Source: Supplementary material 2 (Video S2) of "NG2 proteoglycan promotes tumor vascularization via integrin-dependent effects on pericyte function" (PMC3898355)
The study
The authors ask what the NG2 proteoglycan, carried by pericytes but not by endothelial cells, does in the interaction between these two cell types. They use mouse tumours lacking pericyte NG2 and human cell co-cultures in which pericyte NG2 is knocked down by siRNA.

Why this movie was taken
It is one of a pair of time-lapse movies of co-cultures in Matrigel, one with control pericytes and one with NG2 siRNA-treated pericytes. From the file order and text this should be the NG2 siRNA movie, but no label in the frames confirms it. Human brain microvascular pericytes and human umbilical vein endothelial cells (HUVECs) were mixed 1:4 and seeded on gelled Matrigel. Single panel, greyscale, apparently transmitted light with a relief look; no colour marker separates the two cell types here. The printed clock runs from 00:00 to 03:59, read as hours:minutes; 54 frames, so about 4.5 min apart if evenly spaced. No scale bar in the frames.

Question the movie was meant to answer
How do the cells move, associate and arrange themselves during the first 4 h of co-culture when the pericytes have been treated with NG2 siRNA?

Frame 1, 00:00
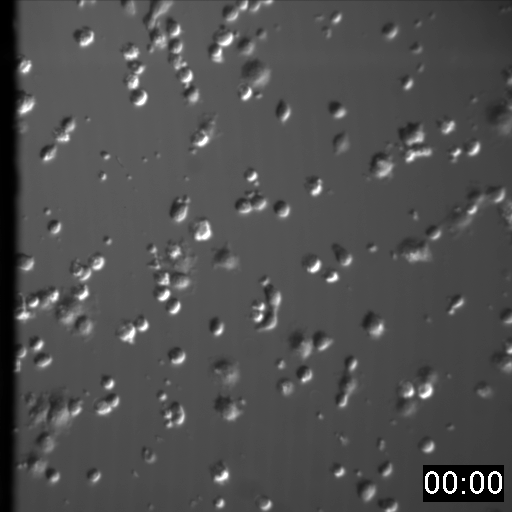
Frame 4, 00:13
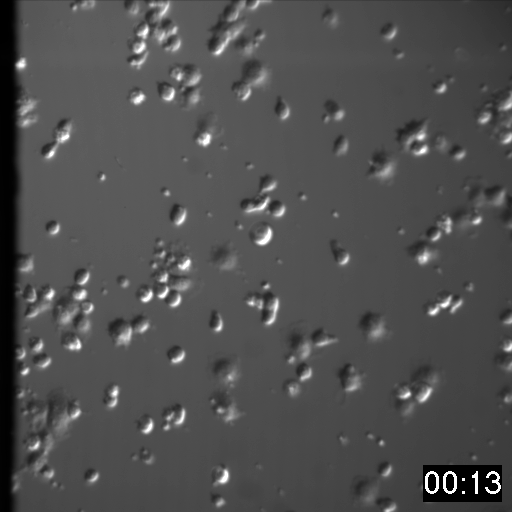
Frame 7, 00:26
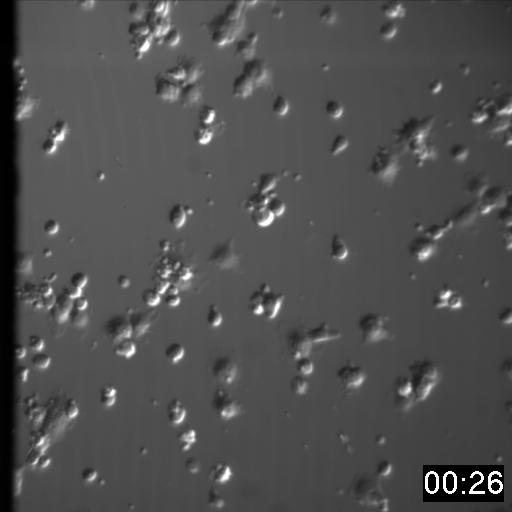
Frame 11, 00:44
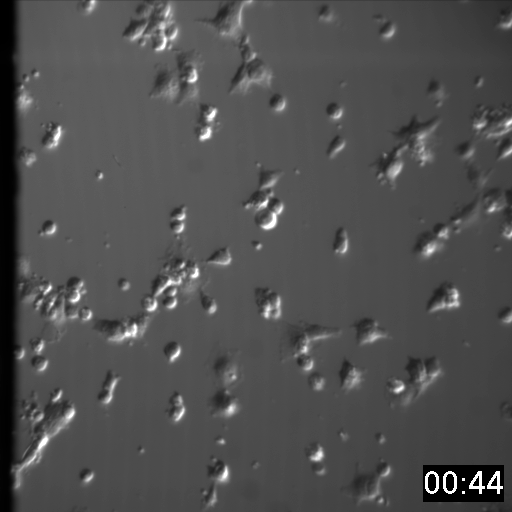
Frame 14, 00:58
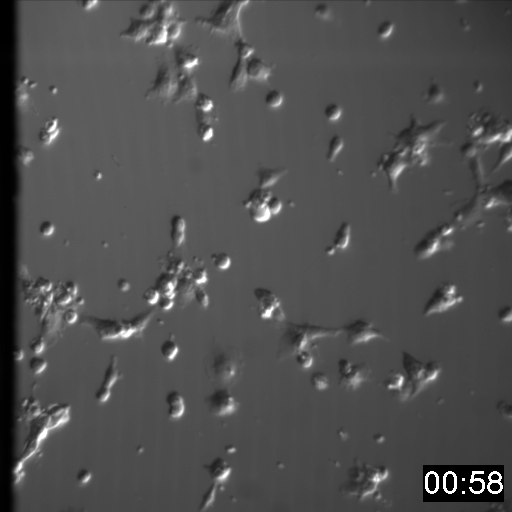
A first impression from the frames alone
The third branch seems to be built by cells that start at a different depth and move into the network plane. Seen: the two blurred patches stay in nearly the same place for about two hours. They show a fuzzy, brush-like fringe near 01:13. Between about 01:53 and 02:57 they become a sharp round cell and a sharp spindle, which later form the third branch. Nearby singles stay about equally sharp, so a global focus change is unlikely. Inference: these cells were below or above the cord plane, and either climbed, flattened into it, or were shifted by local gel deformation. The notes treat the network as flat. Recruitment from another depth would be a separate supply route, and perhaps one typical of one cell type.

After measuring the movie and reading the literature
Blurred cells are probably flat, then contract
Two fuzzy-looking cells that later join a new branch were probably spread thin on the gel and then drew in, as three other cells measured in these movies do, but without depth imaging a height change is not fully excluded, least of all for the lower cell.

On a soft basement-membrane gel, vascular cells first attach and flatten, then elongate and join into cords. The first reader saw two soft-looking cells become sharp and join a late branch, and proposed that they entered the network plane from another depth. The change is real in both cells; the depth reading is not supported, though not fully excluded.

No z-stack exists, so height was never measured. My substitute test blurs each cell's later compact form until its relief matches the soft phase. For the upper cell the real patch is larger and more detailed than the blurred copy in 10 of 10 frames, slightly at first and strongly from 01:13 on. For the lower cell the test gives no such separation: real detail clearly exceeds the copy in only 2 of 10 frames. Gaussian blur is also only an approximation to defocus in relief optics.

The upper patch widens from 704 to 1114 px over about 100 min while its relief falls, then shrinks to 512 px with more than three times the relief. The lower shows no steady spreading and condenses into a spindle between about 01:53 and 02:48. Isolated neighbours stay sharp, so the microscope did not refocus. One of the branch's three cells was sharp throughout, so the branch was not built only from blurred cells.

The strongest evidence is that the soft look is a passing stage in other cells. Three of three measured cells lose relief and regain some or all of it: two in the control movie (156 to 32 to 81; 104 to 24 to 130) and one in this movie (107 to 56 to 107). They were hand-picked, the first does not regain its starting relief, its late area is contaminated by neighbours, and the second is not clearly larger than a blurred round cell. Four more control patches start soft and later elongate or merge into cords. The look therefore occurs with and without NG2 knockdown.

The source paper seeded cells on gel already set, giving no reason to expect buried cells. Its Fig. 5b shows this field and confirms the NG2 siRNA label, without comment on single-cell spreading. Spreading before elongation is a recognised stage for endothelial cells on Matrigel (PMC12074657). Contraction by traction is an inference from published work; it was not tested here, and neither was cell type. What remains is ordinary behaviour and a low-interest result.

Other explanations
1. Cells start at another depth and move into the plane: about 7% upper, 15% lower. For: soft look beside sharp neighbours; the lower cell fits a blurred copy of its later self. Against: the upper cell fails the same test in 10 of 10 frames; the lower has resolved filaments and fringe; 3 of 3 comparison cells show the soft phase as a passing stage after a sharper one; cells were seeded on gel already set, so a buried population is not expected.
2. Global focus drift: about 1%. Isolated singles stay sharp.
3. Local gel deformation changing height or tilt: a few per cent as main cause, possible contributor. Cell-driven Matrigel movement is documented; no beads here.
4. The patches are pericytes: untested, no markers. A matter of identity, not of the optical change.

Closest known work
Nearest opened: PMC12074657 (passages), time-lapse of endothelial cells on Matrigel, restating Parsa et al. 2011: aggregation, spreading, elongation and contact, stabilization, reorganization. Same: spreading precedes elongation and joining within hours. Differs: no pericytes, phase contrast, no soft/sharp appearance. Parsa 2011 not opened. Left as new: only that single cells in this co-culture look soft while spread; no new biology.
PMC6327038 (passages): HUVEC networks with force-driven matrix recruitment; actomyosin required on synthetic fibres. No pericytes.
PMC6834294 (passages): Matrigel patterning by contractility at collective scale.
PMC4133044 (passages): model of rounding, elongation, spreading with stiffness.
PMC4016419 (passages): HUVEC-brain pericyte networks over days; no early spreading.
PMC12524158 (opened, no match).

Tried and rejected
Claim in my first draft that the blur test rejects defocus for both cells: withdrawn, it holds for the upper only. Global focus drift: rejected. Fine/coarse ratio of a check: dropped, contaminated background box. Automatic tracking of control cells: lost them or jumped; replaced by hand-placed boxes. Automatic census of soft patches: kept only as leads, because merged clumps and the dim image corner also pass the threshold. The fan's link from f1 to f4 crosses an 18 px move, so its cycle is counted from f4. One position in the strip check (main 265,475) was empty. One search for recruitment from another depth found nothing relevant in titles and openings.

